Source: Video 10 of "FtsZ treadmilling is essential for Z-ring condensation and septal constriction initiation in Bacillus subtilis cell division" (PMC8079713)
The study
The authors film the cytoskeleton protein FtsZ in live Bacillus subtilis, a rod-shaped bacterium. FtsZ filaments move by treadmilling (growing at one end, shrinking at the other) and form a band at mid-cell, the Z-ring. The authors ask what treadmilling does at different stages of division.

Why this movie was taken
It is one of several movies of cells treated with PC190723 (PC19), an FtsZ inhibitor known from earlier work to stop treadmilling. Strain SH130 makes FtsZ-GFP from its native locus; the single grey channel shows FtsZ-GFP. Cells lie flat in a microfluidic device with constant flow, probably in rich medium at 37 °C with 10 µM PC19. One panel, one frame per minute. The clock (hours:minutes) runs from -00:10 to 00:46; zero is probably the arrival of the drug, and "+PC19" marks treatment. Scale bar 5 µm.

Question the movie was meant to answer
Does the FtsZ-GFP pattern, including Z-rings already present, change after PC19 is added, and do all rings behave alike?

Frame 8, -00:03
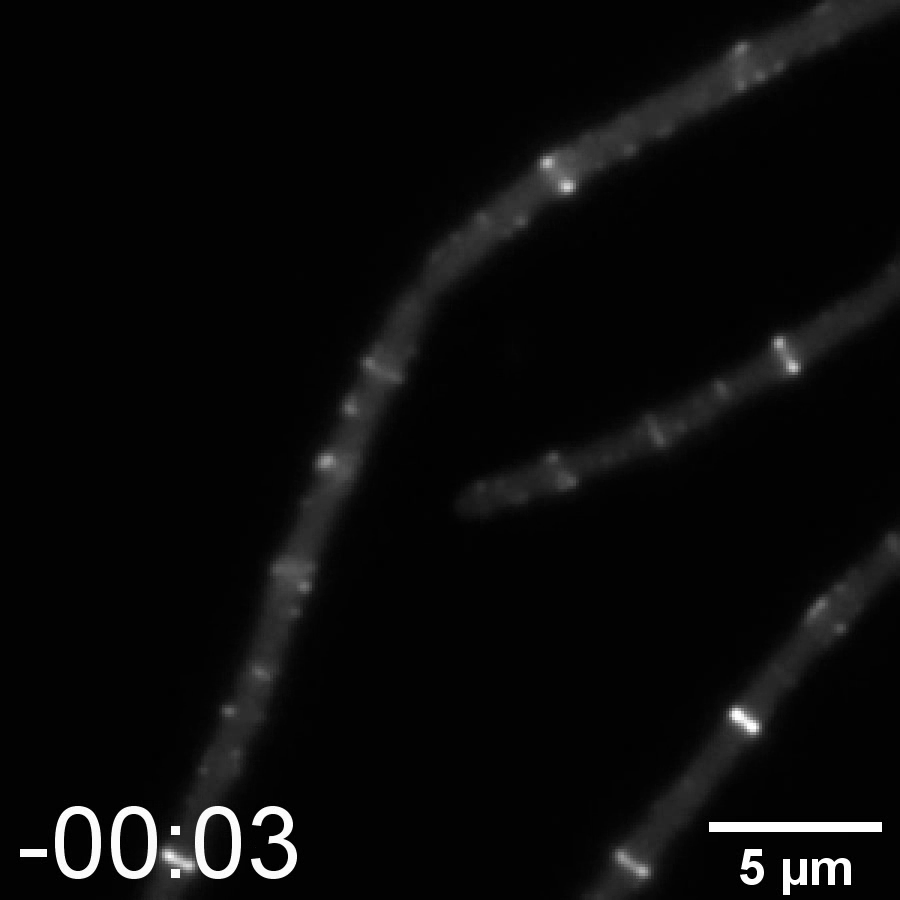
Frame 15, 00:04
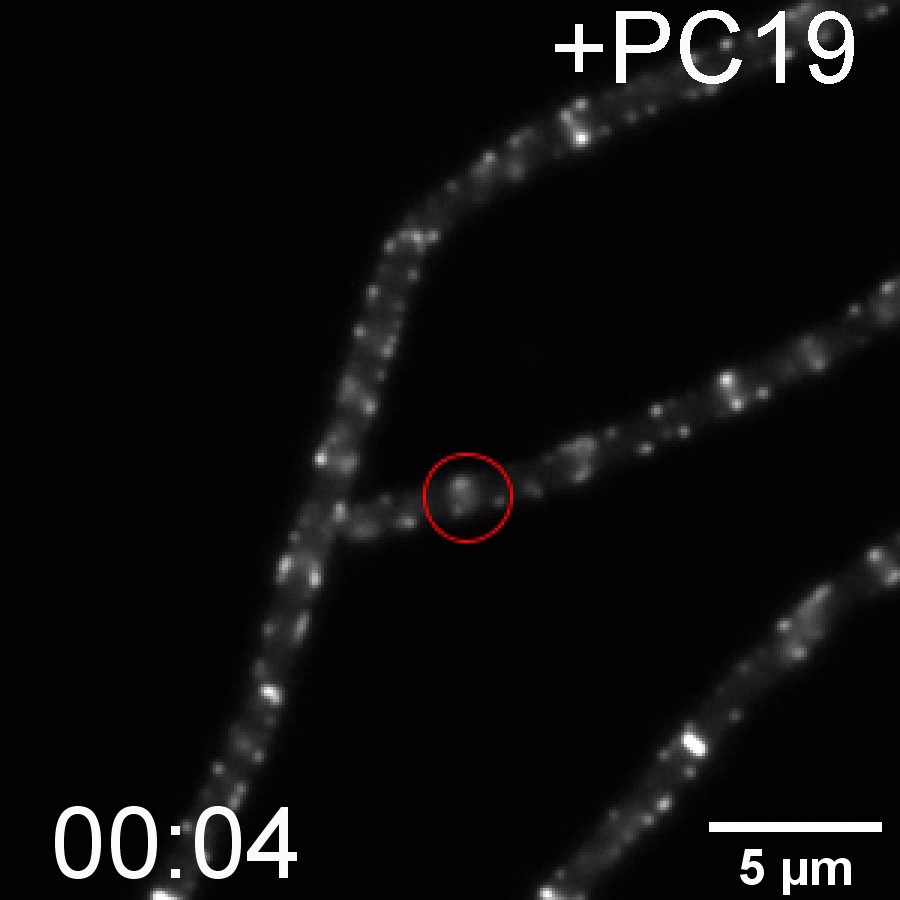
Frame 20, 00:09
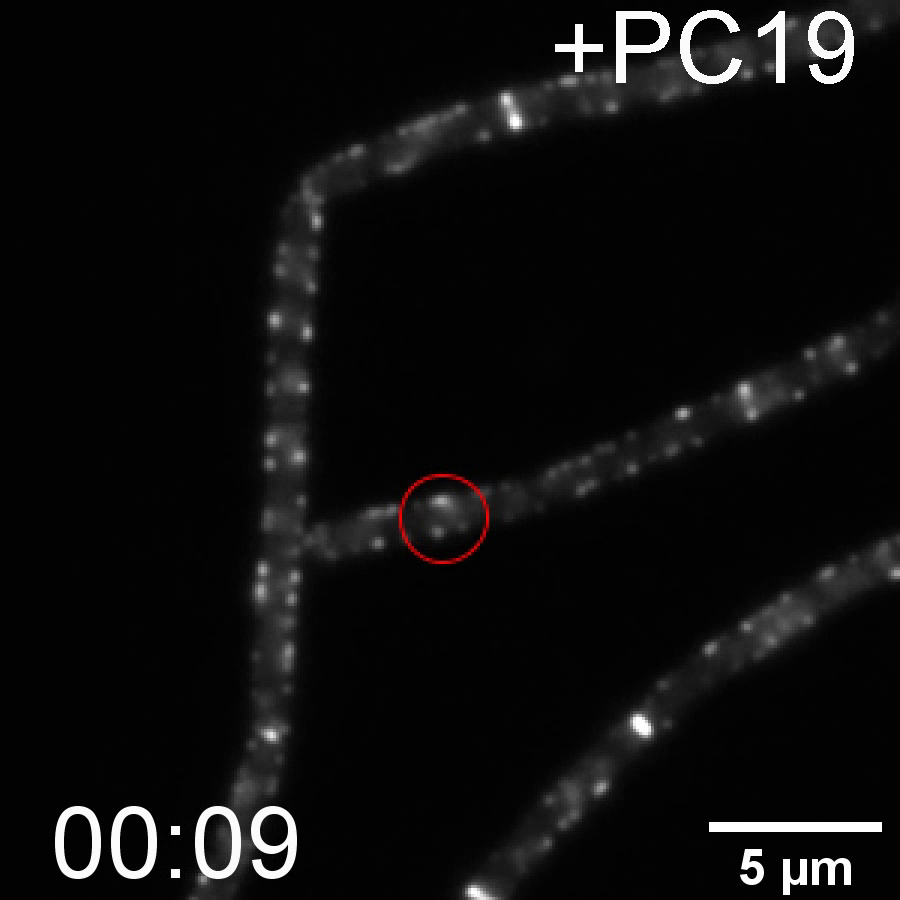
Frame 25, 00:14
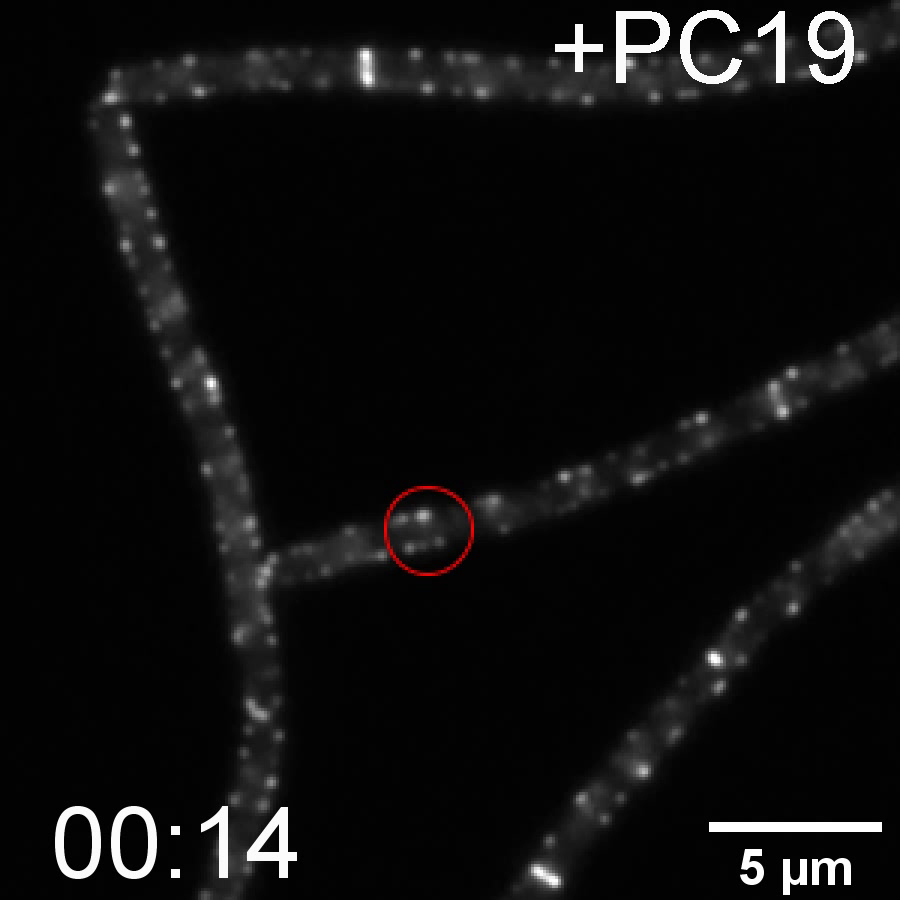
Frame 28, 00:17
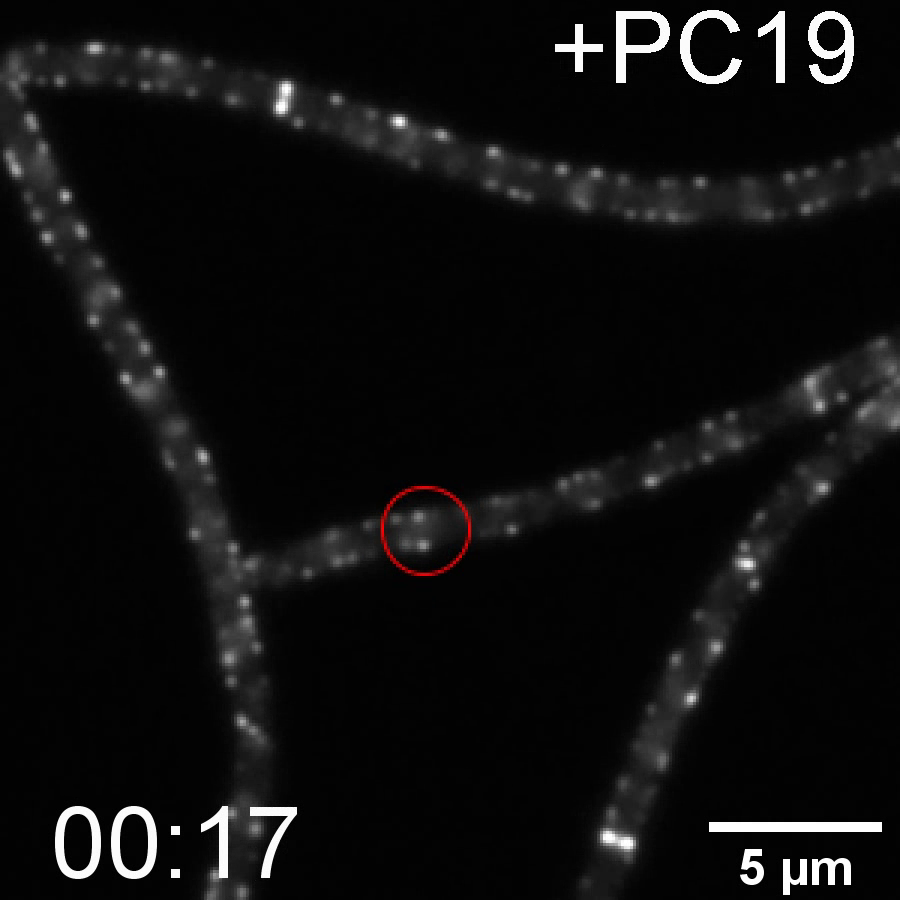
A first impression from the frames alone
The late septum that regains FtsZ under PC19 appears to become the chain's second mechanical hinge. Seen: the compact ring fades to a dot by about -00:01, returns as a short bar by 00:01, and can be followed in sampled frames as a bright spot that becomes a short oblique streak at about 00:12-00:18. From 00:20 to 00:30 a sharp second kink forms in this limb, at about where the streak was heading. Inference: the septum there was closed or nearly closed, so the compressed chain folds at this cell-cell junction. If so, the returning FtsZ sits on late or finished septal membrane, and the oblique streak could be FtsZ on a tilted cross-wall or on new poles. The notes record the FtsZ return but do not link it to the later fold.

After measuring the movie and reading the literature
Bacterial chain folds at a just-finished division site
In one growing chain of Bacillus cells, a division site that had almost lost the protein FtsZ brightened again when an FtsZ-blocking drug arrived and, some ten minutes later, became the place where the chain folded, but two other late division sites in the same field did not fold while in view, so this is one example and not a rule.

First, what cannot be shown or went against the idea. Closure of the septum and splitting of the wall need dyes that this movie lacks. And the fold is one event: of three late rings in this field, one folded and two stayed within 8 degrees of straight at the ring while in view (the fit for the third is poor because of its drawn circle).

The event itself is real. A compact, narrow ring loses FtsZ before the drug, from about 81,000 to 14,000 units in ten minutes, unevenly, while the cell body stays level. A dim dot remains. At 00:01, with the drug, it brightens, reaching 53,000 at 00:04, and at 00:07-00:10 outshines every nearby focus. It can be followed frame by frame as a bar, a Y or V, and an oblique line.

The chain is nearly straight there until about 00:08, then bends: 20 degrees at 00:11, 29 at 00:20, 44 at 00:28. So bending starts earlier than the first reader thought, and between 00:12 and 00:18 its centre is poorly located. As it sharpens, the break lies 0.1-0.5 µm from the spot in two fits and 0-0.5 µm in a third.

Supplementary Video 13 is the same field and minutes, so it checks the pixels and adds neighbours: chain tips press on this chain above the fold and later near its lower part. That is a plausible load, and also the main rival: the septum may simply be near a bend set by contacts.

The four independent movies contain no repeat of the whole sequence. Three show hinges at junctions without FtsZ return: MciZ after ring closure (by eye, the fit failed there), Video 11 before drug and Video 21 before drug. So neither PC19 nor returning FtsZ is needed for a hinge. A late ring that kept its FtsZ under drug did not fold, so retained FtsZ is not enough either.

My reading for this one event: a finished or nearly finished division is a weak joint and the loaded chain folded there, with FtsZ as marker (about 70%). The drug makes FtsZ foci everywhere (PMC5045927), FtsZ normally lingers at new poles (PMC7078482), and growing B. subtilis chains buckle locally (PMC6533293).

The paper does not discuss it: Fig. 3 and Supplementary Figs 13 and 14 stop at constriction outcomes, and searches of text and peer review found nothing. What is left is one refilled division site, worth a membrane-dye repeat.

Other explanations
1. Bend set by contacts and flow, with the septum near by chance (about 25%). For: chain tips touch this chain above the kink and later near its lower part; two other late rings did not fold; with rings about every 4.7 µm, a kink falls within 0.4 µm of one by chance about 15-20% of the time (rough estimate). Against: contacts are not at the kink; the break converges on the spot as the fold sharpens.
2. FtsZ return weakens or splits the septum (about 3%). Against: a second late ring held 35,000-43,000 of FtsZ from 00:14 to 00:26 with at most 8 degrees at the site; a ring-free hinge in Video 11.
3. FtsZ gathers because the chain bends there (about 2%). Against: the spot precedes the bend by about 7-10 min.
4. Focus or bleaching makes the fall and return (under 5%; about the FtsZ part only). For: -00:03 is dimmer than -00:02. Against: body level constant and other rings sharp.

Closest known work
Nearest opened: PMC6533293 (passages). Chaining B. subtilis buckles under growth stress; buckling is very localized, unlike Euler buckling, and kink bands appear; explained there by friction or adhesion. Same: localized folding of growing B. subtilis chains. Differs: no FtsZ, no drug, and the passages I read do not place the buckle at a septum.
PMC7078482 (passages): FtsZ stays transiently at new poles after septum completion, Min removes it; separation follows septation. Same: FtsZ on a finished site. Differs: no PC19, no fold.
PMC5045927 (passages): PC190723 gives many FtsZ foci throughout cells. Differs: no finished site followed over time.
PMC13506060 (not opened): bacterial chains buckle in liquid crystals.
Left as new: one event in which a nearly emptied site regains FtsZ under PC19 and then coincides with a fold. Searches match titles and abstracts only.

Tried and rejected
Perpendicular-centroid tracer: best-kink position jumped across the window; replaced by the outline fit. Circular-sampling angle: scattered by 10-20 degrees, and gave values near 100 degrees where chains touch; its 37 and 33 degree readings for the second late ring were not reproduced by the rotated outline fit (5 and 8 degrees). Rotated fit: recovers the main kink; for the third ring the residual is high (2.0-3.1 px, drawn circle in the way); frames 34 and 38 of the second ring missed the ring and are not used; no fit in MciZ after frame 42. Video 13 as an independent repeat rejected. Oblique line as proof of a tilted cross-wall, and narrowing as proof of a septum, both rejected. My first report called MOESM25 a slow-growth movie; by the file list it is Video 21, fast growth.

